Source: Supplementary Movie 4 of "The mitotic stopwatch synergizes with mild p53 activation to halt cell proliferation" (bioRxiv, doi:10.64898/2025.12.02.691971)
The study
The authors use a CRISPR/Cas9 screen in human RPE1 cells with or without USP28, a stopwatch component, to find essential genes whose loss affects proliferation differently in the two lines, then film mitosis after perturbing selected hits.

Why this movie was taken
One gene followed up is ATP1A1, the catalytic subunit of the plasma membrane Na+/K+-ATPase; ouabain inhibits this pump. Live USP28Δ RPE1 cells were treated with DMSO (left, two pairs of panels) or 10 nM ouabain for 24 h (right, four pairs). Green: CEP192-mNeonGreen, a centrosome marker. Magenta: microtubules (mRuby2-MAP4-MBD on the frame label; the caption says SiR-tubulin). Labels under the panels are the authors' categories; yellow arrowheads in selected frames are also theirs. Spinning-disk confocal, maximum projections from five sections 2.8 µm apart, every 6 min. The clock gives minutes relative to spindle assembly, from -6 to 48. Scale bar 10 µm.

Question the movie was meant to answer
How do centrosomes and spindle microtubules behave through mitosis in ouabain-treated cells compared with DMSO-treated cells?

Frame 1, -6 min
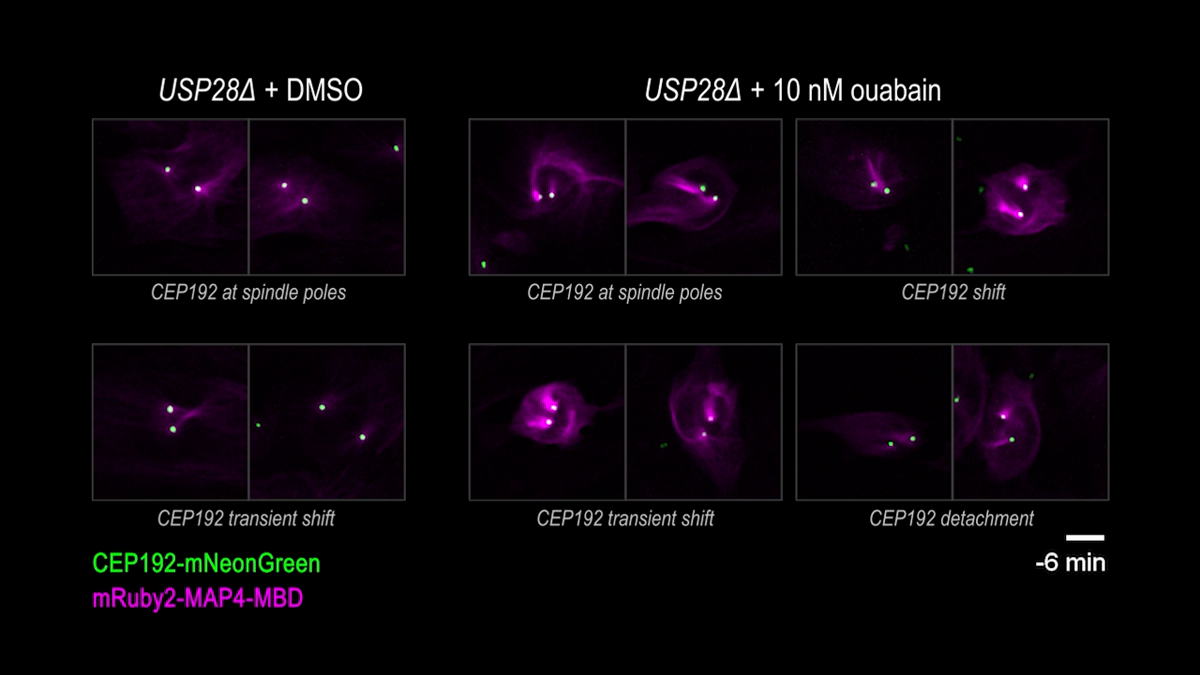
These human RPE1 cells are about to build a mitotic spindle, and in every featured cell the centrosomes have already duplicated and parted into two CEP192 foci. CEP192 is a pericentriolar scaffold that, in other work, recruits Aurora A, PLK1 and γ-tubulin complexes, so that centrosomes nucleate more microtubules as mitosis approaches. Motors then push the centrosomes apart, while dynein and NuMA focus microtubule minus ends into poles and hold the centrosomes there. The Na+/K+-ATPase sits far from this machinery, at the plasma membrane, exporting Na+ and importing K+; blocking it with ouabain disturbs ion balance, and indirectly perhaps volume or protein synthesis. The pump can also signal: in RPE cells, 100 nM ouabain separated centrosomes from nuclei through ERK1/2 (PMC5560699). Without USP28 the stopwatch cannot signal, so any defect here should arise upstream of it or independently.

No bipolar spindle exists yet, consistent with prophase. In DMSO, faint microtubules spread through flat cells, and the centrosomes are 5 to 13 µm apart. Most ouabain cells look more compact, with their centrosomes only 3 to 7.5 µm apart and thick bundles leaving them, some curving around a dark region that is probably the nucleus. This fits strong centrosomal nucleation before the poles have separated far, though shrinkage or earlier rounding would also concentrate microtubules, and a few chosen cells cannot separate these. The labelled shifts and detachment have yet to appear.

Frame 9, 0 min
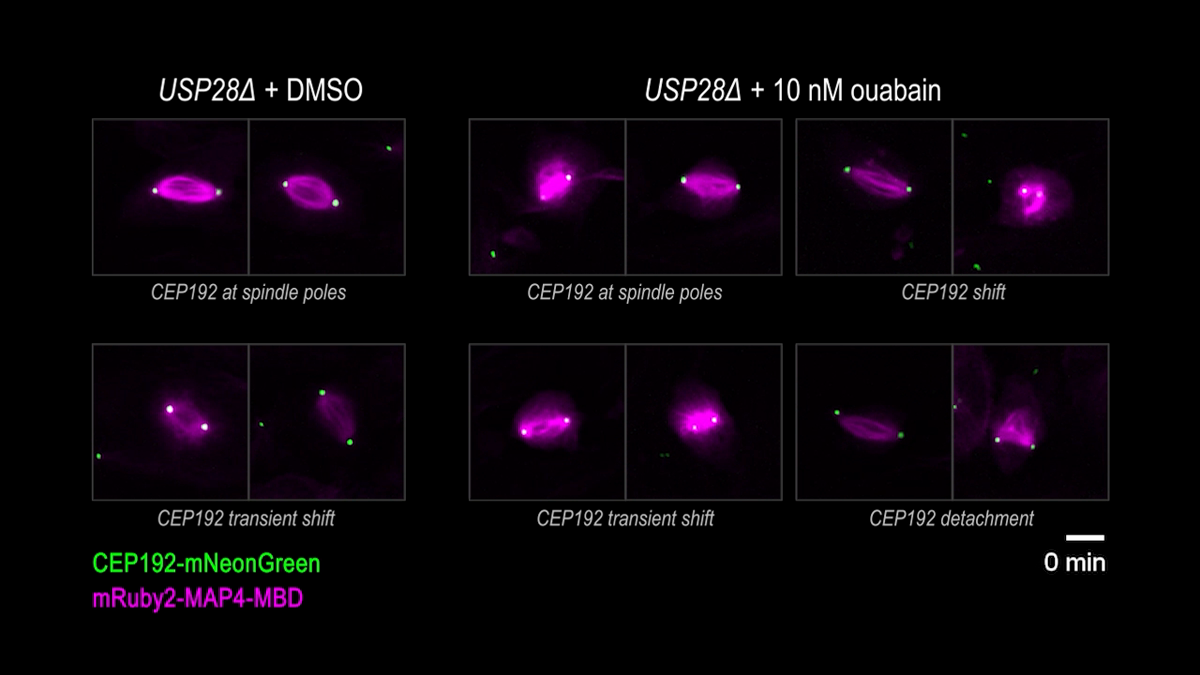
Within six minutes the cells have replaced their long interphase microtubules with compact mitotic arrays, most of them bipolar. This implies that the nuclear envelope has broken down, although neither envelope nor chromosomes are labelled. CDK1-driven changes in microtubule dynamics probably dismantle the old network, while Eg5 slides antiparallel microtubules apart and dynein and NuMA focus their minus ends. All four DMSO cells now have spindle-shaped arrays with CEP192 at or just beyond the two tips, 10 to 17 µm apart.

Several ouabain cells do the same, including one labelled "detachment", so ouabain does not prevent bipolar assembly. In that cell, though, one focus already stands about 2 µm off the spindle axis, beyond the tip, so its link may be loose from the start. Others look less orderly: one "shift" cell holds its centrosomes 4 µm apart beside curved bundles, one "transient shift" cell has them 6 µm apart within a dense microtubule mass, an "at poles" cell is similarly compact at 8 µm, and one "detachment" cell has a triangular array. Delayed pole separation or a tilted spindle could explain these. Because zero is set at spindle assembly, timing before it cannot be compared.

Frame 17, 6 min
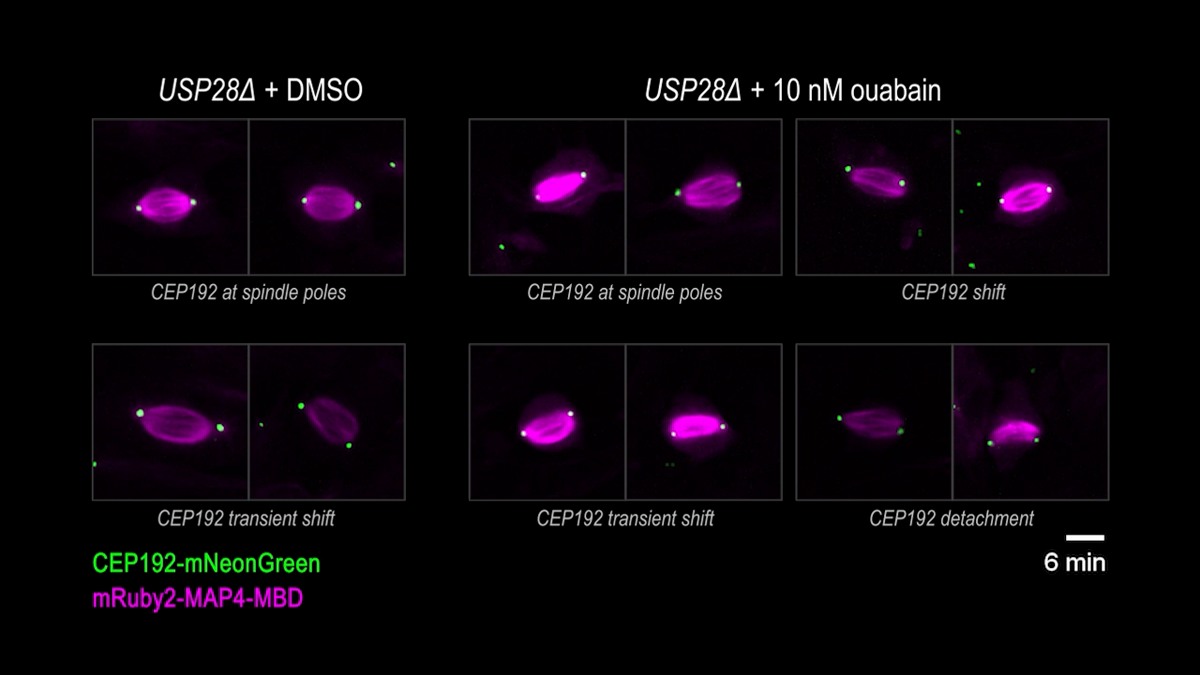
The spindles are maturing from prometaphase arrays into fuller bipolar ones, and ouabain-treated cells have largely caught up. The "shift" cell with adjacent centrosomes now carries them 13 µm apart, at opposite ends of a compact spindle, and the "transient shift" cell's dense mass has become a barrel of similar length. This fits delayed pole separation or a tilted axis that has since levelled, rather than a lasting failure of bipolarity.

In DMSO, one spindle has shortened by about 2 µm while broadening, another has widened from about 6 to 9 µm at nearly constant length, and a third has drawn its poles from 10 to 21 µm apart. Widening probably reflects kinetochore fibres forming and bundling.

Centrosome anchoring now looks less uniform. The second "detachment" cell has collapsed its triangular array into a crescent, with CEP192 foci beneath its ends, and several other ouabain cells hold a focus at a corner of a blunt pole. Yet both DMSO "transient shift" cells also show one or both foci standing off the spindle, so some looseness is normal here. Astral pulling from cortical dynein may be tugging against NuMA–dynein links; a projection could hide or exaggerate small gaps.

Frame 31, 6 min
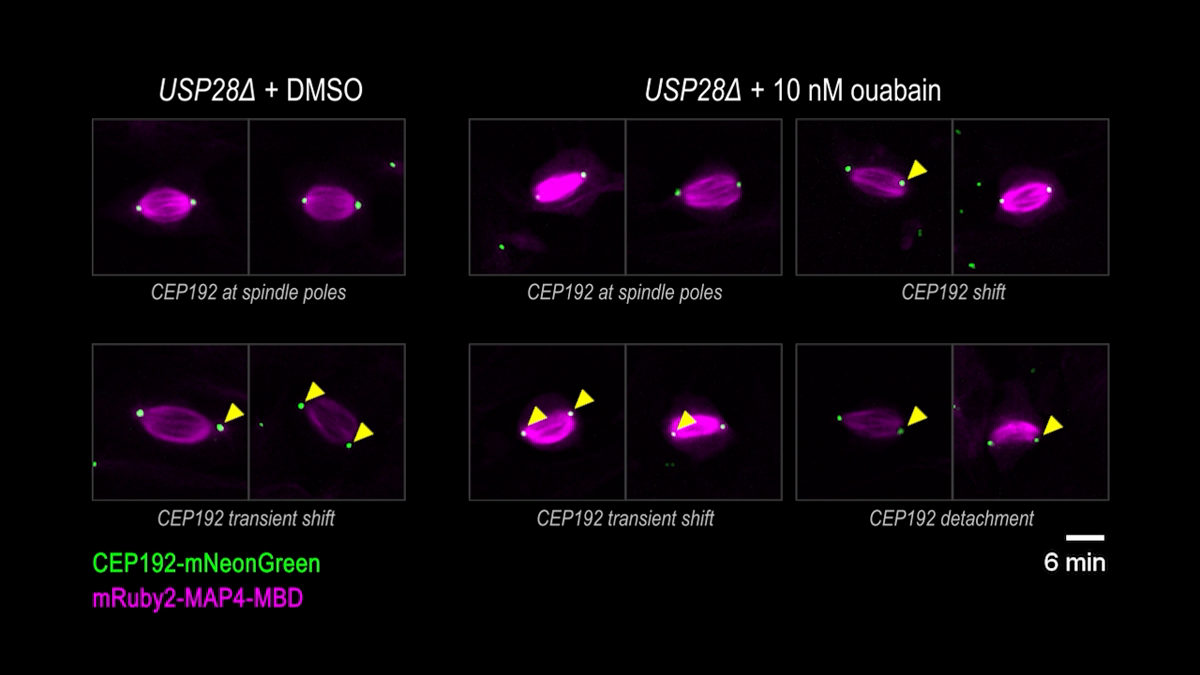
The cells have not moved on: this is the same moment, with arrowheads now marking where the authors judge CEP192 to be off its pole. Six minutes after assembly, the centrosome–pole link is loose in both conditions, in both DMSO "transient shift" cells, one of which has both foci marked, and in five ouabain cells. The second ouabain "shift" cell is unmarked, so its shift presumably comes later.

In that doubly marked DMSO cell, one ouabain "transient shift" cell and the crescent-shaped "detachment" spindle, both centrosomes lie toward the same flank. The spindle body seems bowed or displaced from the line joining them, perhaps by uneven cortical pulling or incomplete minus-end focusing. The spindles remain bipolar, so minus-end focusing evidently tolerates an off-centre centrosome. Since the marked ouabain offsets, up to about 3 µm, are no larger than the DMSO ones, any ouabain effect would have to lie in persistence, worsening or frequency; selected cells cannot give frequency.

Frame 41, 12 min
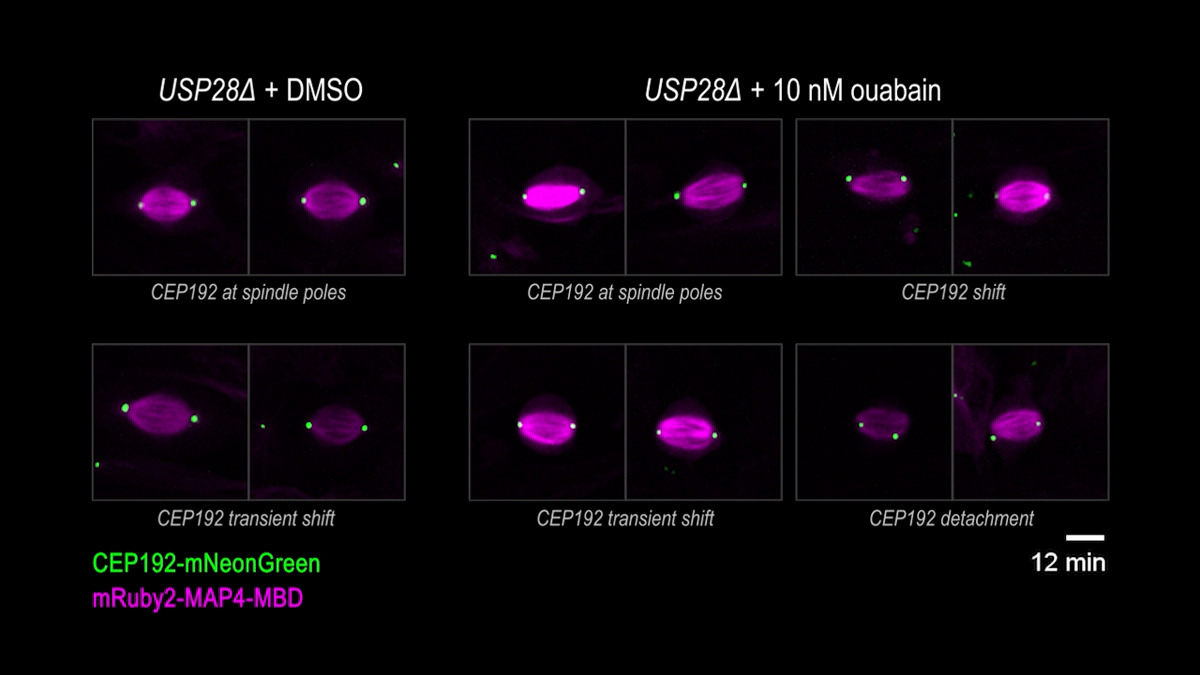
Most spindles are now settling into symmetric, metaphase-like barrels, and in the transient-shift cells the centrosomes have come back close to their axes. Both ouabain "transient shift" spindles have CEP192 at opposite poles, although in the first cell one focus has only halved its offset, from about 2 to 1 µm. The two DMSO ones have drawn their poles closer and largely realigned, although their foci still sit slightly outside the tips. Probably maturing kinetochore fibres, together with dynein and NuMA at their minus ends, are recapturing the centrosomes, so ouabain does not abolish this correction.

Three other ouabain cells have not corrected. In the first "shift" cell both foci lie along one flank, above the spindle body. In the first "detachment" cell the spindle has shortened while one centrosome has slid to its underside, leaving the two foci under 10 µm apart, down from 16 µm. The second has turned its crescent into a barrel, yet one focus is left below its pole, and it is the opposite focus from the one marked earlier. These spindles organise microtubules without a well-anchored centrosome, which favours a weakened centrosome–pole link over failed bipolarity. The second "shift" cell is still aligned.

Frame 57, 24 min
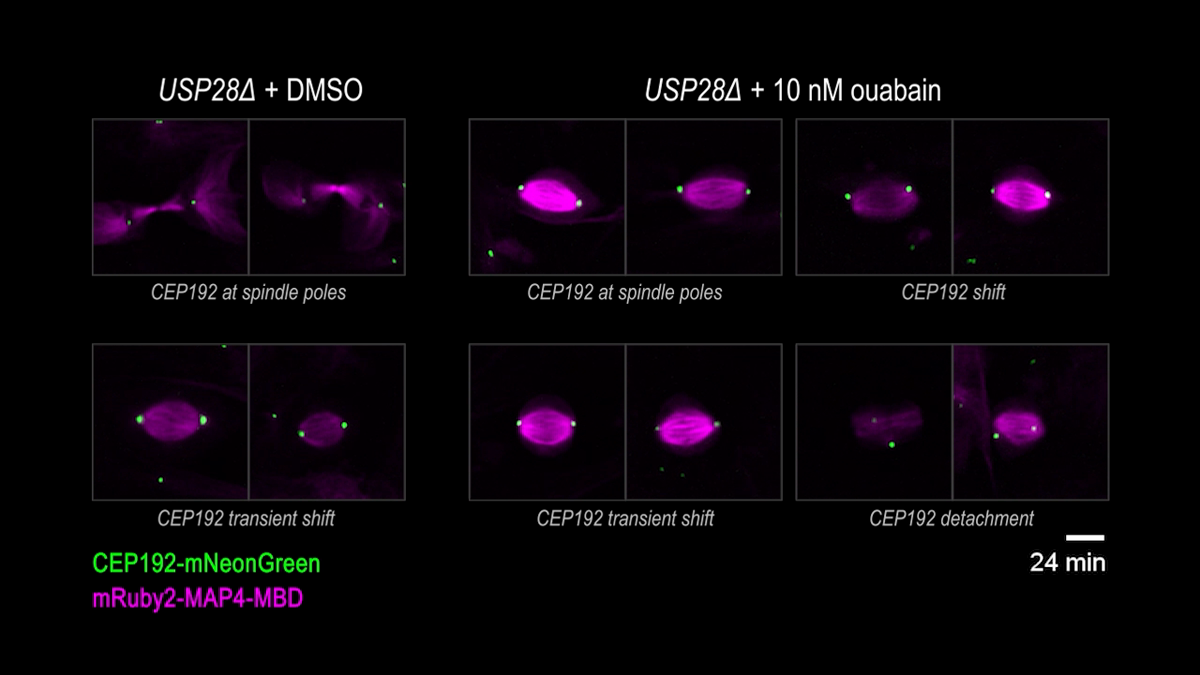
The checkpoint has been satisfied in three cells, letting APC/C trigger anaphase, although chromosomes are unlabelled. Both DMSO "at spindle poles" cells elongated by 18 min, carrying their centrosomes out from about 15 to 22 µm apart, and now have midbody-like bundles from compressed central-spindle microtubules. New arrays fan from the CEP192 foci, one on each side of the bundle, so each daughter probably gets one centrosome. Three of these four foci now lie on the bridge-facing side of their daughter, so centrosomes begin to leave the old pole soon after segregation even in control cells.

The first ouabain "detachment" cell has just elongated, with a central constriction typical of anaphase. One CEP192 focus lies beside its midzone, the other over one half-spindle, and neither end carries one. Probably kinetochore and midzone microtubules drive this elongation, since the checkpoint reads kinetochore attachment, not centrosome position; centrosome inheritance could become unequal. In the second "detachment" cell, one focus remains off its pole while the other has moved about 2 µm inside the far tip, though projection could mean above or below the spindle.

The first "shift" spindle keeps its offset. The remaining ouabain cells and both DMSO "transient shift" cells stay metaphase-like, so delay is not confined to ouabain.

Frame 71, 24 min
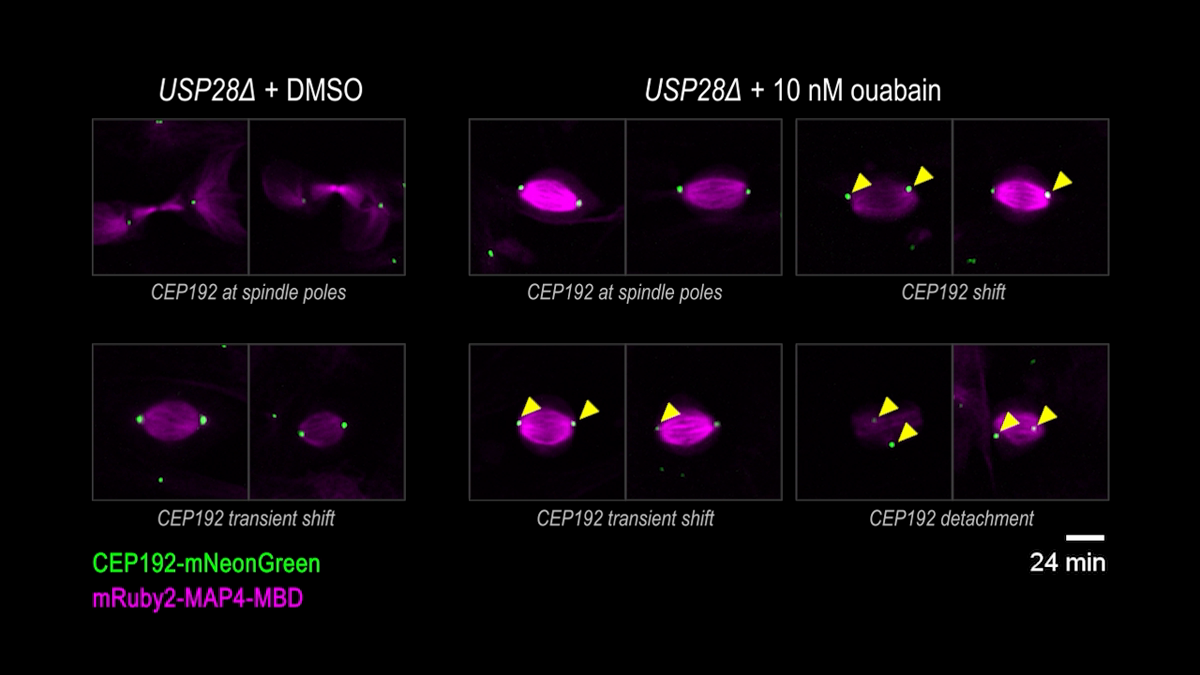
The cells have not advanced: this is the same 24 min moment, with arrowheads now marking ten CEP192 foci in six ouabain cells and none in DMSO. Both DMSO "transient shift" cells were marked at 6 min, so the authors evidently count their centrosomes as recaptured while the spindles still wait in metaphase; their foci lie within about 0.5 µm of the spindle axis.

Under ouabain the picture is graded. Both "transient shift" cells and one focus of the second "shift" cell are marked, but these foci are only about 1 µm off the axis, hardly more than an unmarked one in an "at poles" cell. In the first "transient shift" cell this is the residue left at 12 min, so the centrosome was probably never fully centred rather than freshly released. In those two cells the arrowheads also point to the same foci as at 6 min, so they may simply follow them after partial recapture. Only the first "shift" and the two "detachment" cells show clear displacement.

This supports an effect on persistence or severity, resting on those three cells. Centrosome tethering must be maintained throughout metaphase, and ouabain probably weakens it indirectly, through altered ions, cell volume, signalling or pole-protein levels; longer time under spindle forces could also contribute.

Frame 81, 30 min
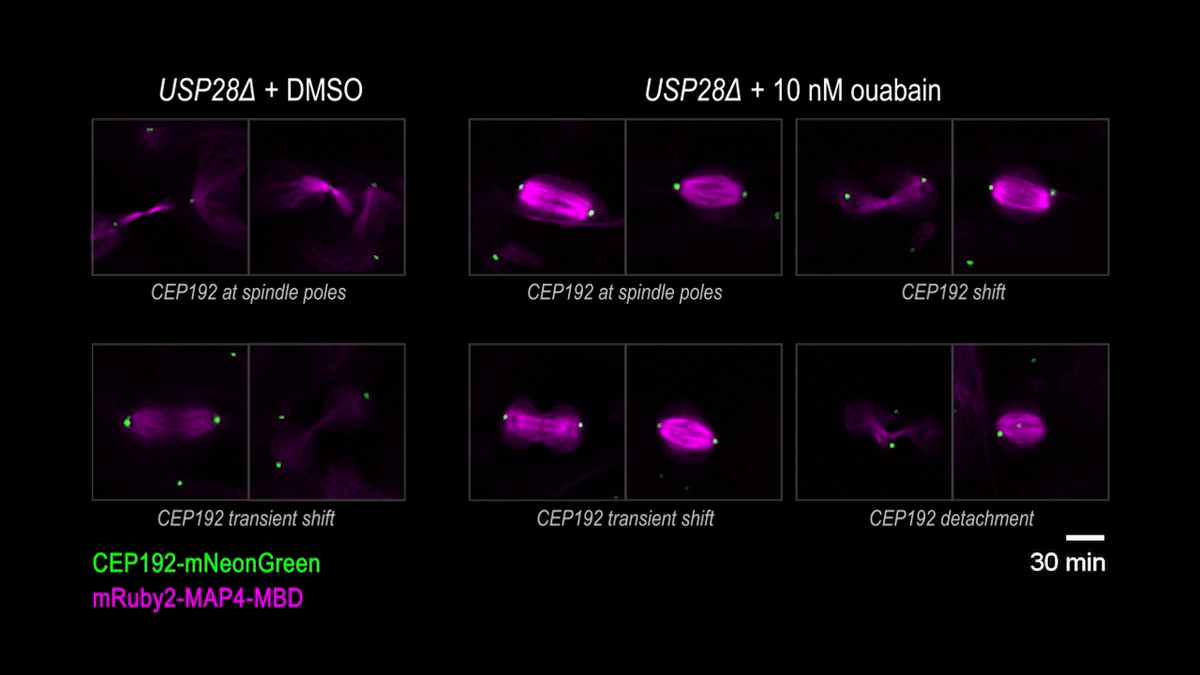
Anaphase has now begun in most of the waiting cells, whether or not their centrosomes are anchored. Both DMSO "transient shift" cells have left metaphase: one spindle has elongated, the other has already narrowed to a central bundle, with CEP192 at its outer ends. In the second DMSO "at poles" cell, already in cytokinesis, one centrosome has reached the bridge itself, so such a position late in division is not in itself a sign of detachment.

Under ouabain, one "at poles" spindle is lengthening, and the first "transient shift" cell has a furrow, its foci near opposite ends. The first "shift" cell also divides, its centrosomes still toward one flank of each half. In the first "detachment" cell, both foci now flank a bent central bundle, and the outer ends lack CEP192. Unlike the DMSO centrosome, these were off their poles before anaphase, so segregation forces evidently never carried them outward; one daughter could inherit both, or their partition could be left to the cleavage plane.

Four ouabain cells remain metaphase-like, including a well-anchored one and the second "detachment" cell, whose inner focus has travelled about 5 µm from the far half of the spindle to its middle. Displacement therefore does not predict delay here, consistent with a checkpoint that senses kinetochores.

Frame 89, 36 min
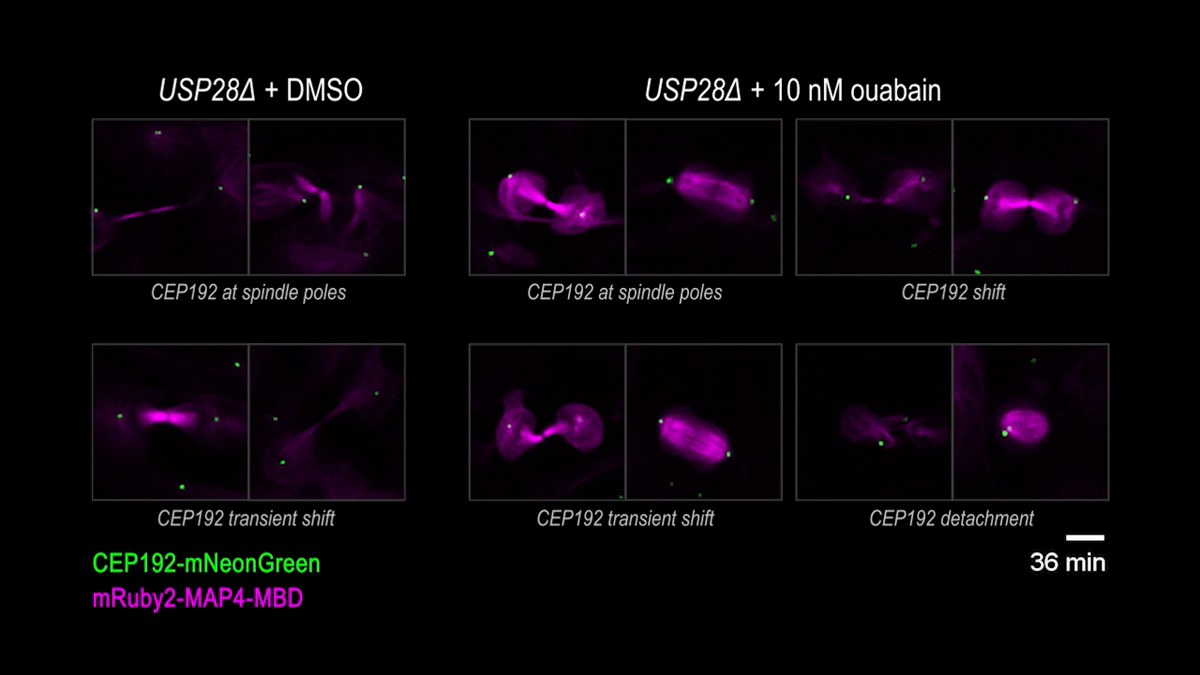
All but one of the cells are now in anaphase or later, and the one still metaphase-like is the second "detachment" cell. Its inner CEP192 focus has left mid-spindle and now sits about 2 µm from the other focus, at one edge. The opposite end has no centrosome, yet the microtubules remain a compact barrel. Dynein moving along spindle microtubules toward their minus ends could explain this last leg, but not the earlier crossing from the far half, where minus ends point the other way. The loose centrosome was therefore perhaps drawn by its partner's aster or by cortical dynein over the spindle surface; the barrel is almost as long as before, so a new tilt explains little of the closeness. If this axis holds, one daughter could receive both centrosomes.

The second "shift" cell went from metaphase to a furrowed cell with a central bundle in six minutes, keeping CEP192 at its outer ends, so a slight offset need not disturb partition. The other "transient shift" and "at poles" spindles have elongated too. In the first "shift" cell, one centrosome now lies at the mouth of the bridge while the other stays out in its daughter. In the first "detachment" cell, both foci still flank the fading bundle.

The last cell to wait is detached, but the other detached cell divided first under ouabain, so displacement still does not predict delay.

